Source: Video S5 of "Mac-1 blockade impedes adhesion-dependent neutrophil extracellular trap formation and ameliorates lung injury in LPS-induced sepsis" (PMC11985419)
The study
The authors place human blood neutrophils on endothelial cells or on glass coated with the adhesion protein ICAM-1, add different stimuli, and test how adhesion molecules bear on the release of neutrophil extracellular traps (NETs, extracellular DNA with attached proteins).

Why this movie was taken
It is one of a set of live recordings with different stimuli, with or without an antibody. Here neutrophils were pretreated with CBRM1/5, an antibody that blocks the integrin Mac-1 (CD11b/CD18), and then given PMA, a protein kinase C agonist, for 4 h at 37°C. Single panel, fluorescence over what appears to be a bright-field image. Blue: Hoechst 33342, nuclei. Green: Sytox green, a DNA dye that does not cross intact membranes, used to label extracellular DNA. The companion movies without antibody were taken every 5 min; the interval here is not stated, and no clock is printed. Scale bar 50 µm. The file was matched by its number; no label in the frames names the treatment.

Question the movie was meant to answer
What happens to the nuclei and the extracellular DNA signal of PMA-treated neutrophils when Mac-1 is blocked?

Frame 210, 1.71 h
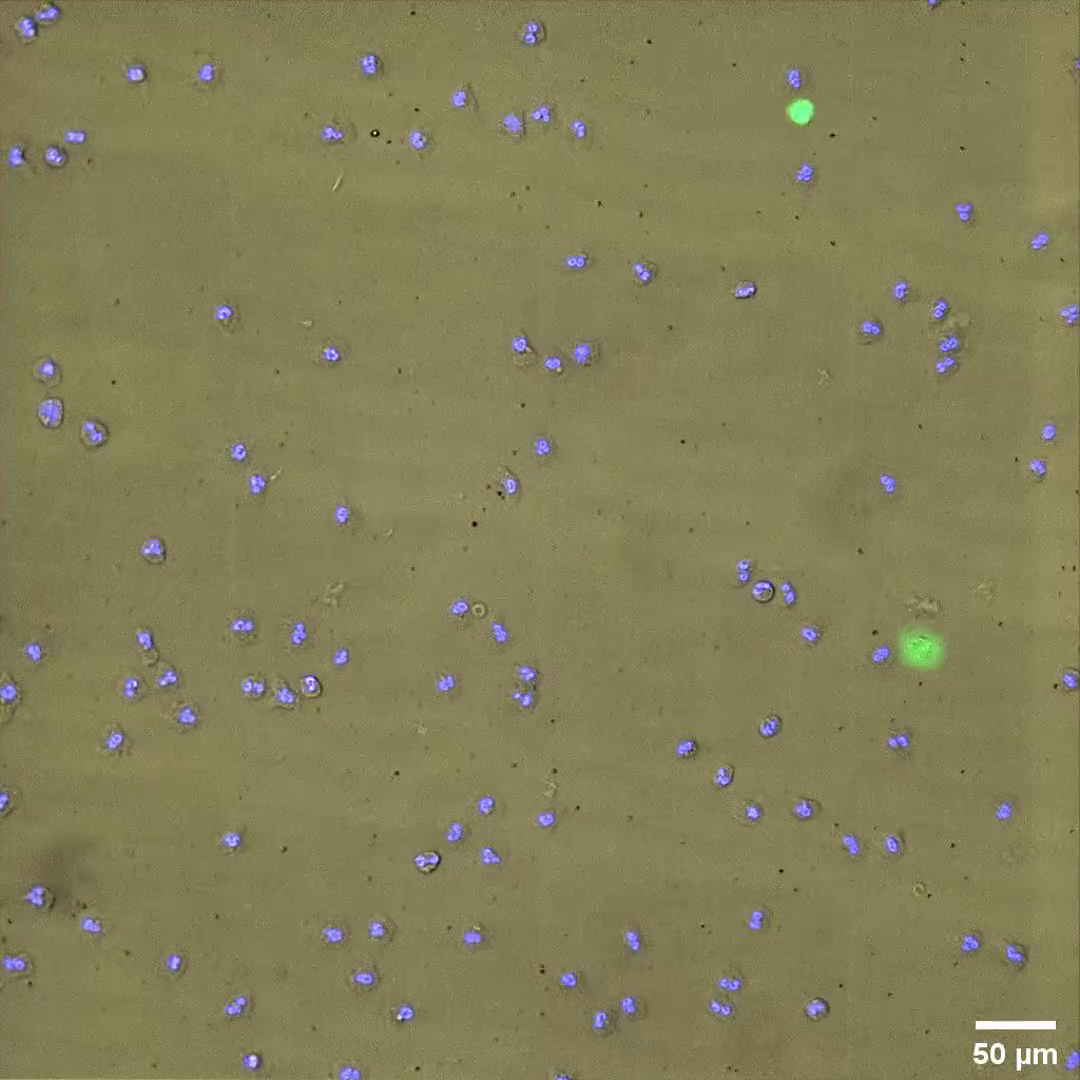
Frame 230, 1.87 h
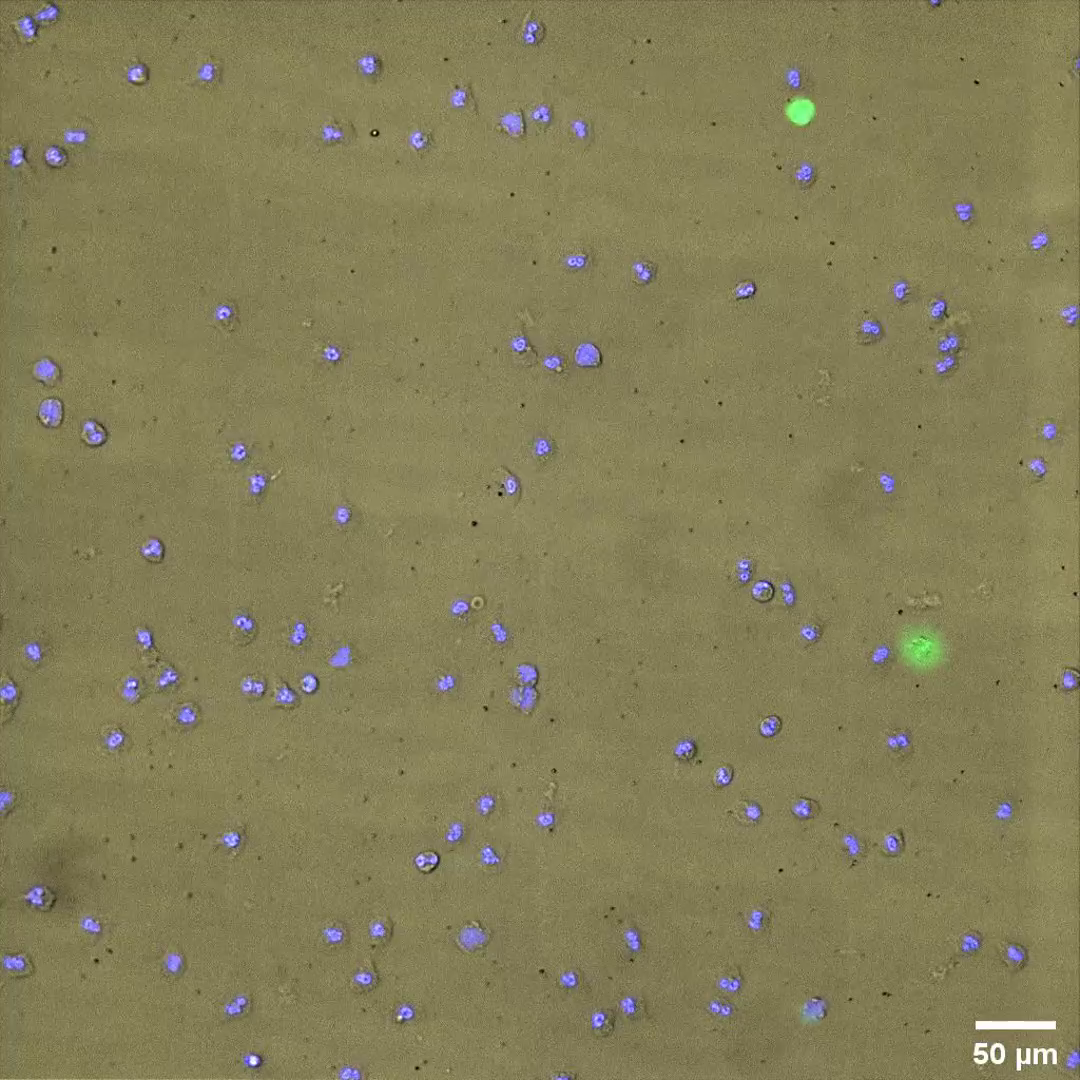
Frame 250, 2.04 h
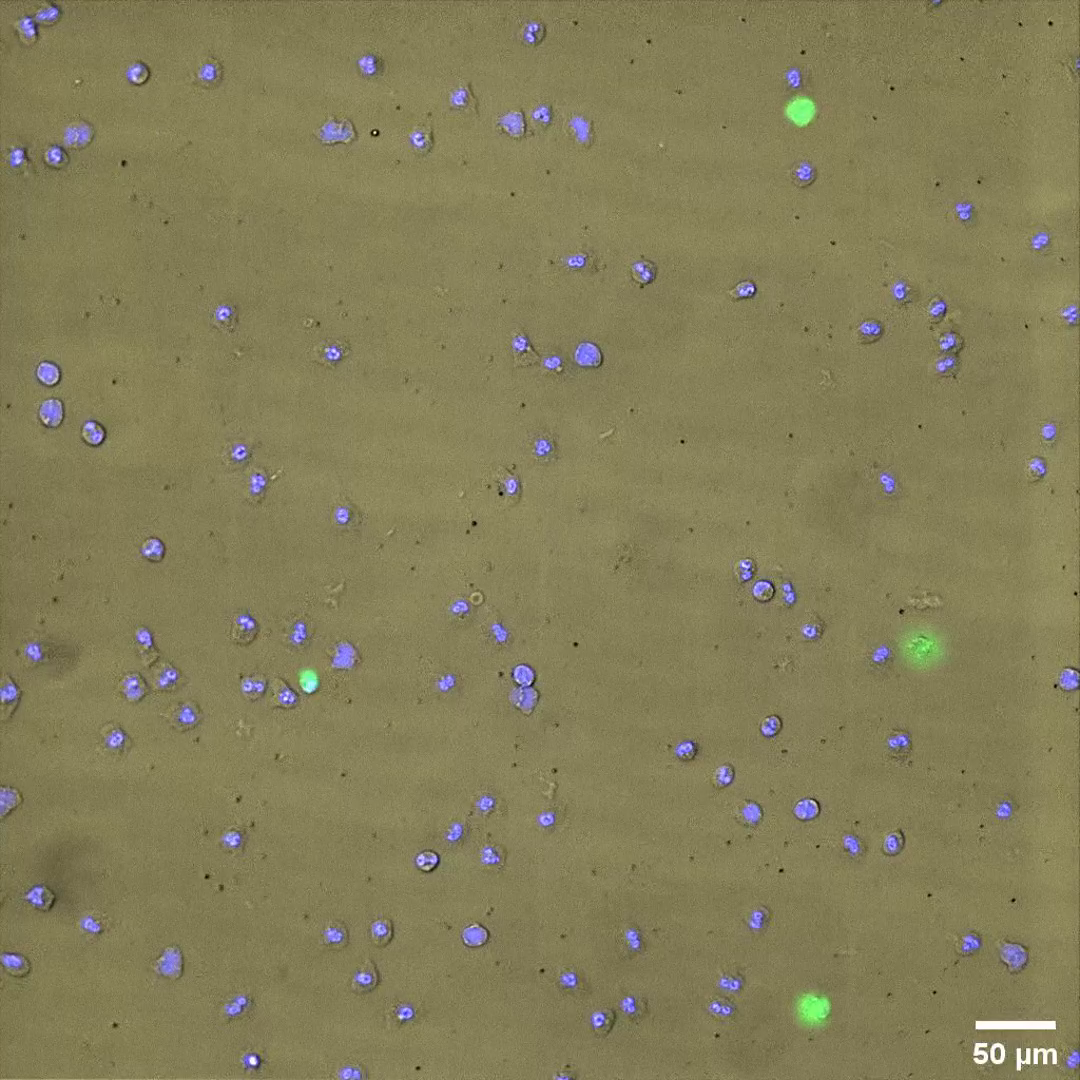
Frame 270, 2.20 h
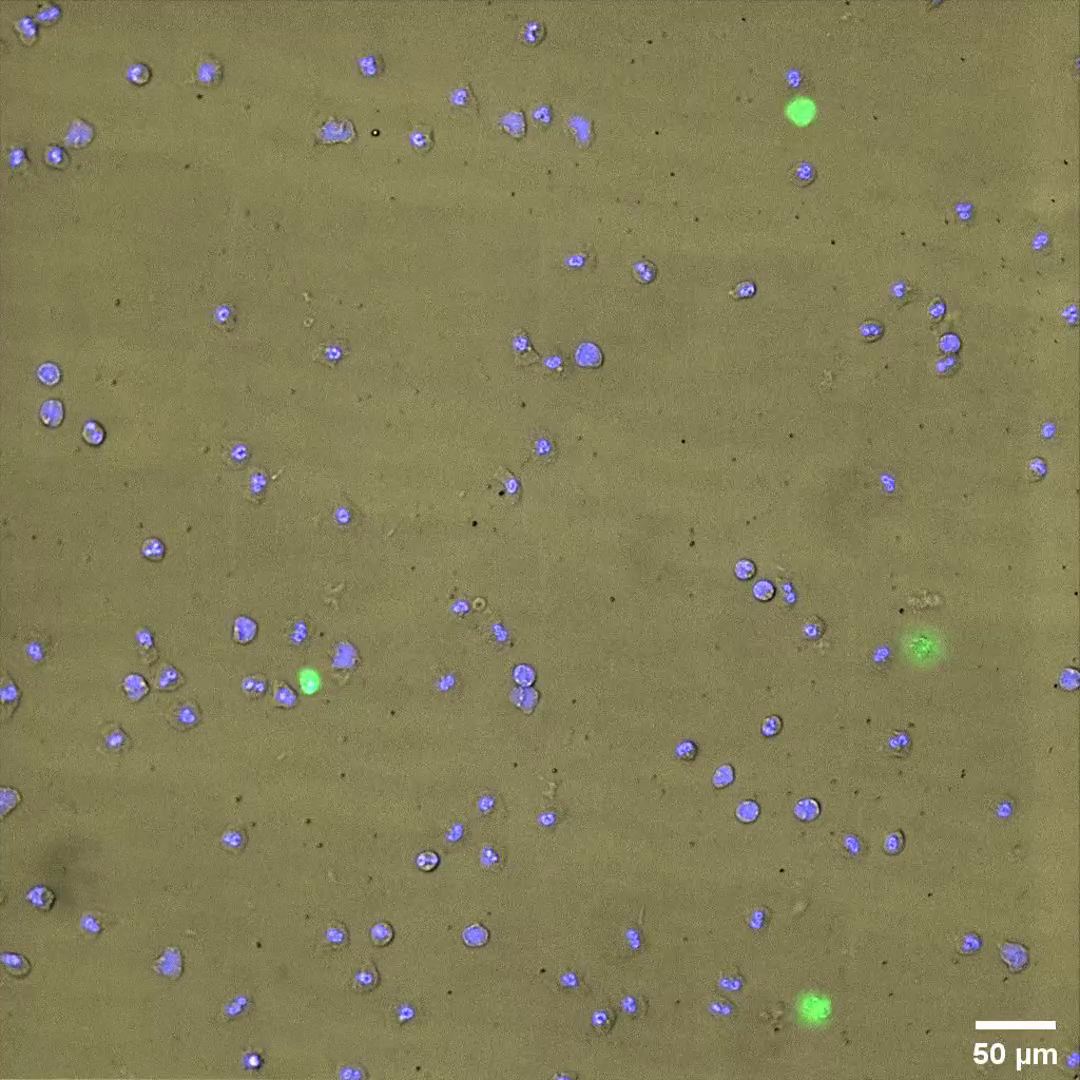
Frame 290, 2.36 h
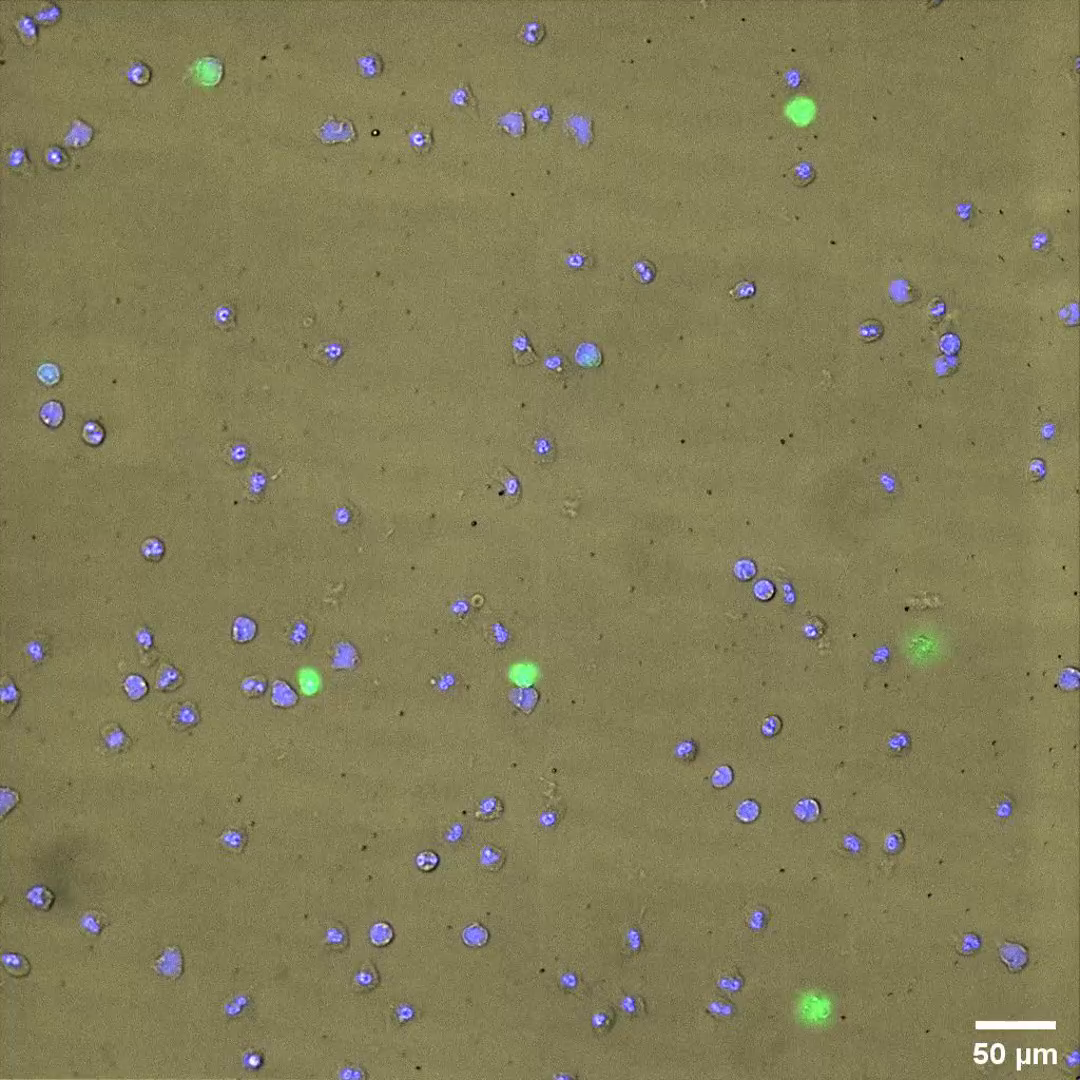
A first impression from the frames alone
Some permeable neutrophils keep their DNA as a smooth, sharp-edged body for 1.5-2.5 h. The upper-right cell takes up Sytox at about 1.5 h and the central disc at about 2.4 h. Both still look round and compact at 4 h, while neighbours burst into clouds 25-30 µm across within one recorded step. Membrane permeability is therefore not enough for DNA expulsion here. A small dye-permeable pore with an intact cortex or membrane scaffold, or chromatin that is less swollen or more crosslinked, could hold the DNA in; this is inference. It matters because Sytox counts would score such cells as NETs.

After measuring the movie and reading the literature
Leaky neutrophils whose DNA stays nearly cell-sized
In two movies of PMA-treated neutrophils, 23 of 71 larger dye-leaky cells still held their DNA in a roughly cell-sized ball half an hour after dye entry instead of a wide cloud, but the two outcomes grade into each other and most of the balls that could be followed blurred slowly.

A neutrophil making a NET swells its chromatin, becomes leaky and then loses its DNA. Sytox lights up at the leak, so a green cell has not necessarily released anything. The first reader picked two PMA-treated cells, with Mac-1 blocked, that turned green yet stayed round.

What decides the cause could not be tested: there is no membrane label, no depth, and the movie is a display composite with 26% of green-body pixels near saturation.

Both cells are there. The upper-right one takes up dye at 1.5 h from one edge and levels off near 19.5 um. The central disc turns green at 2.3 h and stays at the 18-19 um of its already swollen nucleus. Half an hour after dye entry the ring 12-16 um from their centres reads about 1 grey level; 21 clouds have a median of 21.5 and are already 24.5 um wide one image after onset.

The wider claim needs narrowing. By that ring measure 10 of 36 larger bodies here, and 13 of 35 with PMA alone, lack a halo at 30 min. If every direction must be clear the counts are 3 of 36 and 9 of 35. Here all six that could be followed for an hour gained some halo, where blank areas did not; three stayed below the original cut and two became clearly hazy. With PMA alone, six of six stayed below 10, and their rise is within drift. Halo strength runs without a gap, and tests for two classes disagree. So this looks like variation in how fast and how far DNA spreads after leaking, with no lasting second state shown.

The antibody is not needed, since PMA alone gives similar cells. Nuclear size before leaking did not predict the outcome (rho -0.03). The upper-right cell swelled from an 11 um nucleus to an 18 um body after leaking, so a torn cell with a cohesive gel fits as well as an intact shell.

The paper scores every Sytox-positive object by area and intensity, and its Figure 3A shows round discs at 4 h without comment; Figures 2 and 5 show similar bodies. Trapalyzer already defines permeabilised neutrophils as a stage distinct from NETs, with the same dyes, and notes that release is gradual. What is left is following single cells for up to 2.5 h: a small new example and a fair caution that a Sytox count does not equal a NET count.

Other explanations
1) Fully ruptured cell with cohesive chromatin gel: not excluded, about 40%, overlapping the best reading. For: upper-right body swells after dye entry. Against: central disc does not.
2) Display or focus artefact hides a faint wide cloud: about 15%. Against: the ring measured is unsaturated, blank areas read 0 (5-95%: -1 to 0.01 in S5), and clouds in the same frame read 21.5. For: RGB with clipped low values; DNA spread in z or very dilute would be missed.
3) Simply slow or delayed release, caught before completion: strong rival, about 40%, overlapping the best reading. For: halo rose in 6 of 6 in S5 and 2 of 6 reached 14-15. Against: the named cells remain at 3-4 after 1.7-2.5 h.
4) Antibody effect: no support, 10/36 with against 13/35 without; one movie each and different display scaling, so a modest effect is not excluded.
5) Necrosis or secondary necrosis: about 15% for the upper-right cell, which had a small bright nucleus at dye entry; no death marker.
6) Less swollen chromatin beforehand predicts retention: not supported; prior Hoechst diameter against halo rho -0.03 (p 0.86) in S5, -0.05 (p 0.76) in S2. Diameter is only a rough proxy for swelling; crosslinking untested.

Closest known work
Nearest: PMC10285529 (Trapalyzer; opened, passages read). Same: Hoechst/Sytox; a class of neutrophils with permeabilised membrane distinct from NETs; gradual permeabilisation; states that separating this class from NETs is difficult because release is gradual. Differs: E. coli co-culture and benchmark images, not the same cell followed. Left as new: only the per-cell follow-up, up to 2.5 h.
PMC6138659 (Neubert 2018; opened, passages read). Same: PMA, chromatin fills the cell, then membrane ruptures. Differs: the delay described precedes rupture; the passages read do not describe dye-positive cells that fail to spread.
PMC13012954 (opened, passages read). Same: impermeable dye appears before DNA release. Differs: intermediate permeabilised states are not made a class.
PMC7132277 (Thiam 2020): tried, not in the open collection.
PMC9754625, PMC12547243: not opened, abstracts only; NINJ1/gasdermin precedent for permeability without full rupture, in other cell deaths.

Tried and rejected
Two discrete classes: BIC for 1 against 2 components in S5 99.3/96.7 (halo, too weak) and 32.4/40.9 (edge width, favours one); in S2 96.0/105.0 (halo, one) and 55.7/44.0 (edge width, two): inconsistent. 
Stable retention: narrowed after the blank control and direction test. A check was the same test, ended by a script error and rerun. 
The first halo measure used a median over directions and hides one-sided leaks; with all directions the count drops from 10 to 3 of 36 in S5 and from 13 to 9 of 35 in S2. 
Prior nuclear size: no prediction. Onset time: none in S5 (rho 0.05), weak in S2 (rho -0.34, p 0.046). 
Repeated frames: only the expected 10-frame hold. The first hand-drawn box missed the central disc, replaced by segmentation.

